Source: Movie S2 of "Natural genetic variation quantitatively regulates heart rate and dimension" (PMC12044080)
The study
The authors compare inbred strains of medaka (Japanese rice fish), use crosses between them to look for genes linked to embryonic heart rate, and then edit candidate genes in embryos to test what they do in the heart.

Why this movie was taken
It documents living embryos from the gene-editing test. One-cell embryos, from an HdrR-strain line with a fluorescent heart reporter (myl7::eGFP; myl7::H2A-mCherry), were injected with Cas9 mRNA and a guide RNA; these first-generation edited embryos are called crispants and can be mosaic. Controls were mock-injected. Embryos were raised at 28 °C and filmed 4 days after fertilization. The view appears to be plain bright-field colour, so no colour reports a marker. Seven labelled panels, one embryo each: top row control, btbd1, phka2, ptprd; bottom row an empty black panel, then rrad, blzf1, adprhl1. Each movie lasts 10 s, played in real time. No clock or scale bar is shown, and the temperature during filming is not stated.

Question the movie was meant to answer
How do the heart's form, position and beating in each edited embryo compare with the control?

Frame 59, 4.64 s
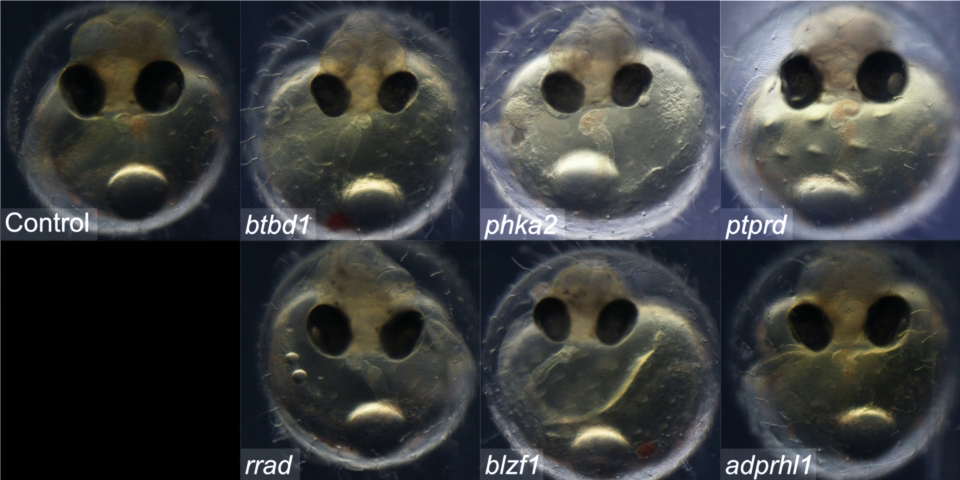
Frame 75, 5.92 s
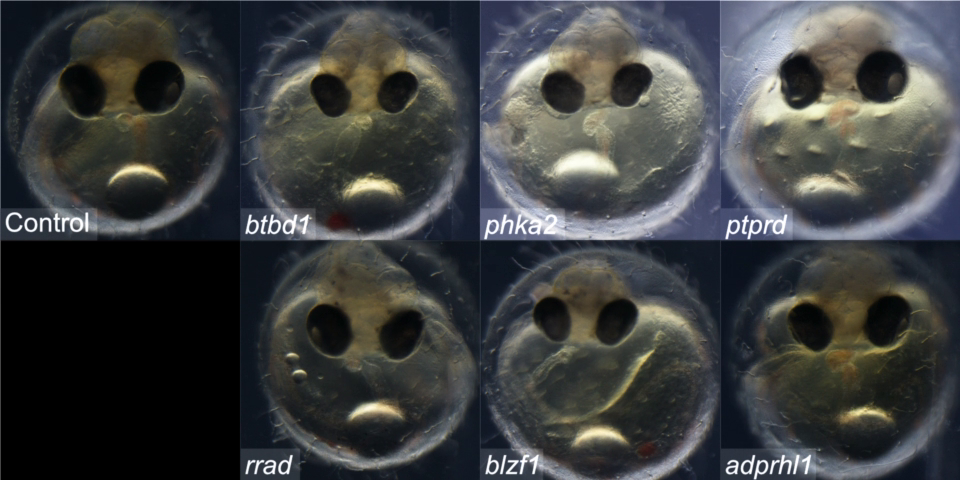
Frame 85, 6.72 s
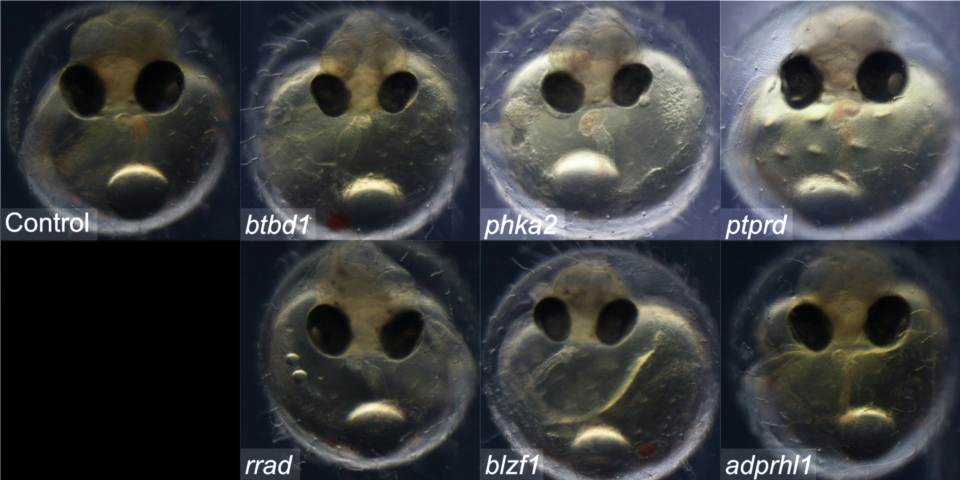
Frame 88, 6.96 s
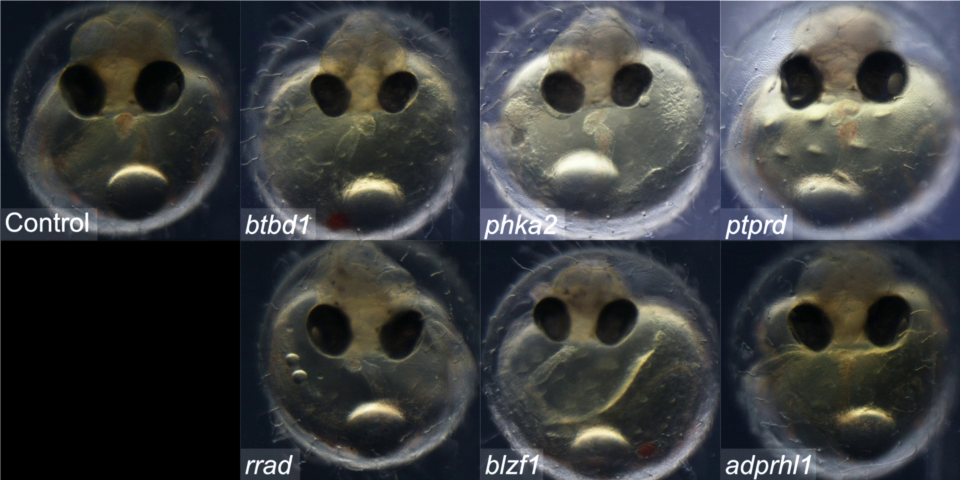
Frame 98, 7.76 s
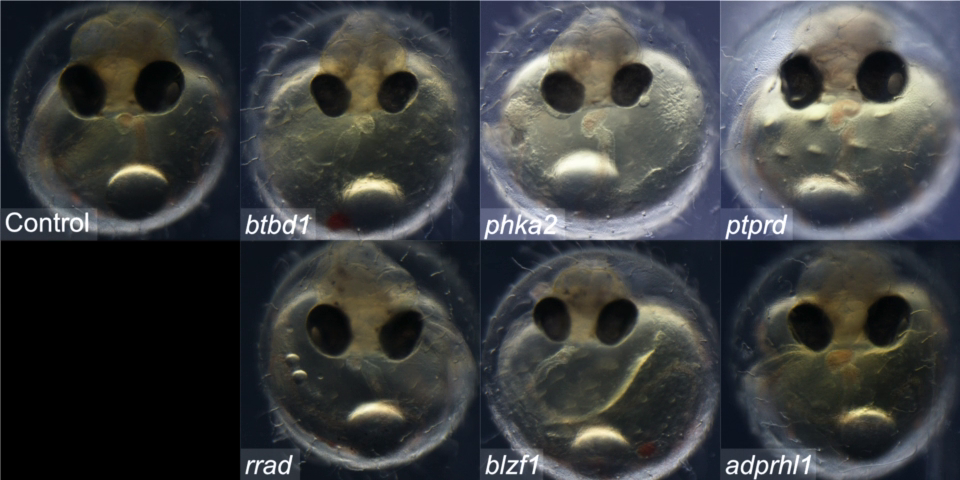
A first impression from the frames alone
The adprhl1 conduction ratio appears to worsen within 10 s, from alternating 2:1 and 3:1 to repeated 3:1. Seen in frames: ventricular emptyings near 0.48, 1.64, 3.3, 4.5, 6.4, 8.1 and 9.9 s give intervals of about 1.2, 1.7, 1.2, 1.9, 1.7 and 1.8 s, against an atrial interval of about 0.6 s. The first half alternates short and long intervals; after 4.5 s only long ones appear. Inference: intervals near multiples of the atrial cycle suggest the ventricle is still driven by the atrium, with the ratio drifting toward 3:1, rather than beating as an independent escape rhythm. The companion movie labels this recording 2:1, so the full sequence may hold more than the label says. Seven beats are few, and timing is limited by 0.08 s frames.

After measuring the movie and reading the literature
Edited fish heart mixes 2:1 and 3:1 block
In one adprhl1-edited medaka embryo the ventricle answered every second atrial beat in 2 of 6 cycles and every third in 4 of 6 (order 2,3,2,3,3,3) at a steady atrial rate, so the paper's "2:1" label is too simple, but six cycles cannot show that the block was getting worse.

What cannot be claimed comes first. This is one mosaic embryo, 10 seconds and six ventricular cycles. Whether the block worsens needs longer recordings and siblings; its cause needs voltage or calcium imaging. None is available. With two short cycles among six, both fall in the first half 20% of the time by chance, and the ratio went from 3:1 back to 2:1 once. The proposed drift is not supported.

What is seen is clear. The atrium empties 16 times with a steady 0.603 s period, and the separately encoded copy in Movie S4 gives 0.604 s. The ventricle begins to empty seven times. Counting atrial strokes per ventricular cycle gives 2, 3, 2, 3, 3, 3: two of six cycles are 2:1 and four are 3:1. In short cycles one atrial stroke fills the ventricle, which then contracts (frames 53-57). In long cycles it fills, stays full, receives another stroke, swells and then contracts (frames 68-78). Peak filling forms two classes, 41-42 and 48-49 units.

That the atrium still drives the ventricle is likely: phase locking is 0.82-0.86, expected by chance in 0.6-1.2% of trials. Against it, there are only seven beats, and the first two emptying intervals are 2.34 and 2.71 atrial periods because the second beat is late (0.42 s). That beat lies in the poorest part of the file. By inference, the first atrial beat after each contraction fails because the ventricle remains emptied for 0.7-0.9 s, and the second is marginal.

The mixture repeats in 0 of 2 other movies opened. S4 contains the same clip. The one independent adprhl1 embryo, an F2 mutant, is constant 2:1 (11 beats), which speaks against 3:1 as a general effect of the gene. Both controls are 1:1.

The paper already reports this block as 2:1, labels the clip 2:1, and plots its uneven beats in Fig. 5D with fewer atrial marks than measured. Fig. 3, Fig. 4 and Fig. S6 show proportions or one rate per embryo; I read only the caption of Fig. S8, still images. 3:1 is not named in the passages found. Block moving from 2:1 to higher degree is known in drug-treated zebrafish (PMC12785441), and variable ratios in people (PMC6393571). Xenopus Adprhl1 knockdown kept conduction intact (PMC4990356). What remains new is a small correction: this embryo's mean ratio is 2.67:1, and "2:1" fits two of six cycles.

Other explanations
1) Independent escape rhythm. Against: R 0.82-0.86, chance 0.6-1.2%; contraction never occurs straight after a fill, always about 0.2-0.4 s later. For: 7 beats, two non-integer emptying intervals (2.34, 2.71). About 8%.
2) Constant 2:1 as labelled. Excluded for this clip: 4 of 6 cycles hold 3 atrial beats.
3) Sampling noise. 1.2 vs 1.8 s differ by about 7 frames of 0.08 s; excluded as the cause of the two classes.
4) Alternating Wenckebach (conduction time lengthening before a longer block). For: the latest beat (0.42 s) follows a short cycle and precedes a long one. Against: 1 case, in the poorest part of the file; the other short-cycle beat has 0.24-0.30 s depending on which end is used, within the range of the rest. Cannot tell, about 15-20%.
5) Long ventricular action potential rather than AV-canal block. For: emptied phase outlasts an atrial cycle. Against: none testable; an unfilled ventricle would look the same. Cannot tell.
6) Ventricle excited but too weak to contract on some beats (myofibril disarray reported for adprhl1). Against: the full ventricle does not visibly shrink in frames 68-77. Needs voltage or calcium imaging.
7) Temperature or light drift. Atrial period steady to 0.02 s argues against temperature; light untested.

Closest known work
Nearest: PMC12044080 (source, opened): same embryo, AV block reported and plotted but called 2:1. Left as new: only that 4 of its 6 cycles are 3:1.
PMC12785441 (opened at the matching passage): zebrafish embryos given MDPV go from 2:1 AV block to higher-degree block with dose; same kind of rhythm, different species and cause, across doses not within one clip.
PMC6393571 (opened): human atrial flutter with varying 2:1 and 4:1 conduction, ascribed to alternating Wenckebach periods; same class of variable-ratio block.
PMC4990356 (opened): Xenopus Adprhl1 knockdown, inert ventricles but calcium waves with no conduction block in 22 hearts; differs.
PMC5090966 (opened): zebrafish miR-19b loss, long ventricular action potential, every-other-beat block after terfenadine; no 3:1 in the passages read.
PMC10969970 (opened): popdc1 zebrafish, 2:1 block; no 3:1 in the passages read.
PMC10531093 (opened): scores drug-induced 2:1 block by rate ratio.

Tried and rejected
Worsening trend: 20% by chance, rejected as unsupported. High threshold (0.8) ventricular crossings split two-step fills and gave spurious events. Stem G-channel peaks included extra peaks (12 for 7 beats), so the backflow reading is visual only. The first S4 atrial detection missed one beat and gave R = 0.13; rerun with 16 beats gave R = 0.86. One stray rrad F0 crossing (0.55 + 0.81 s) is treated as a threshold artefact, not checked by frame.

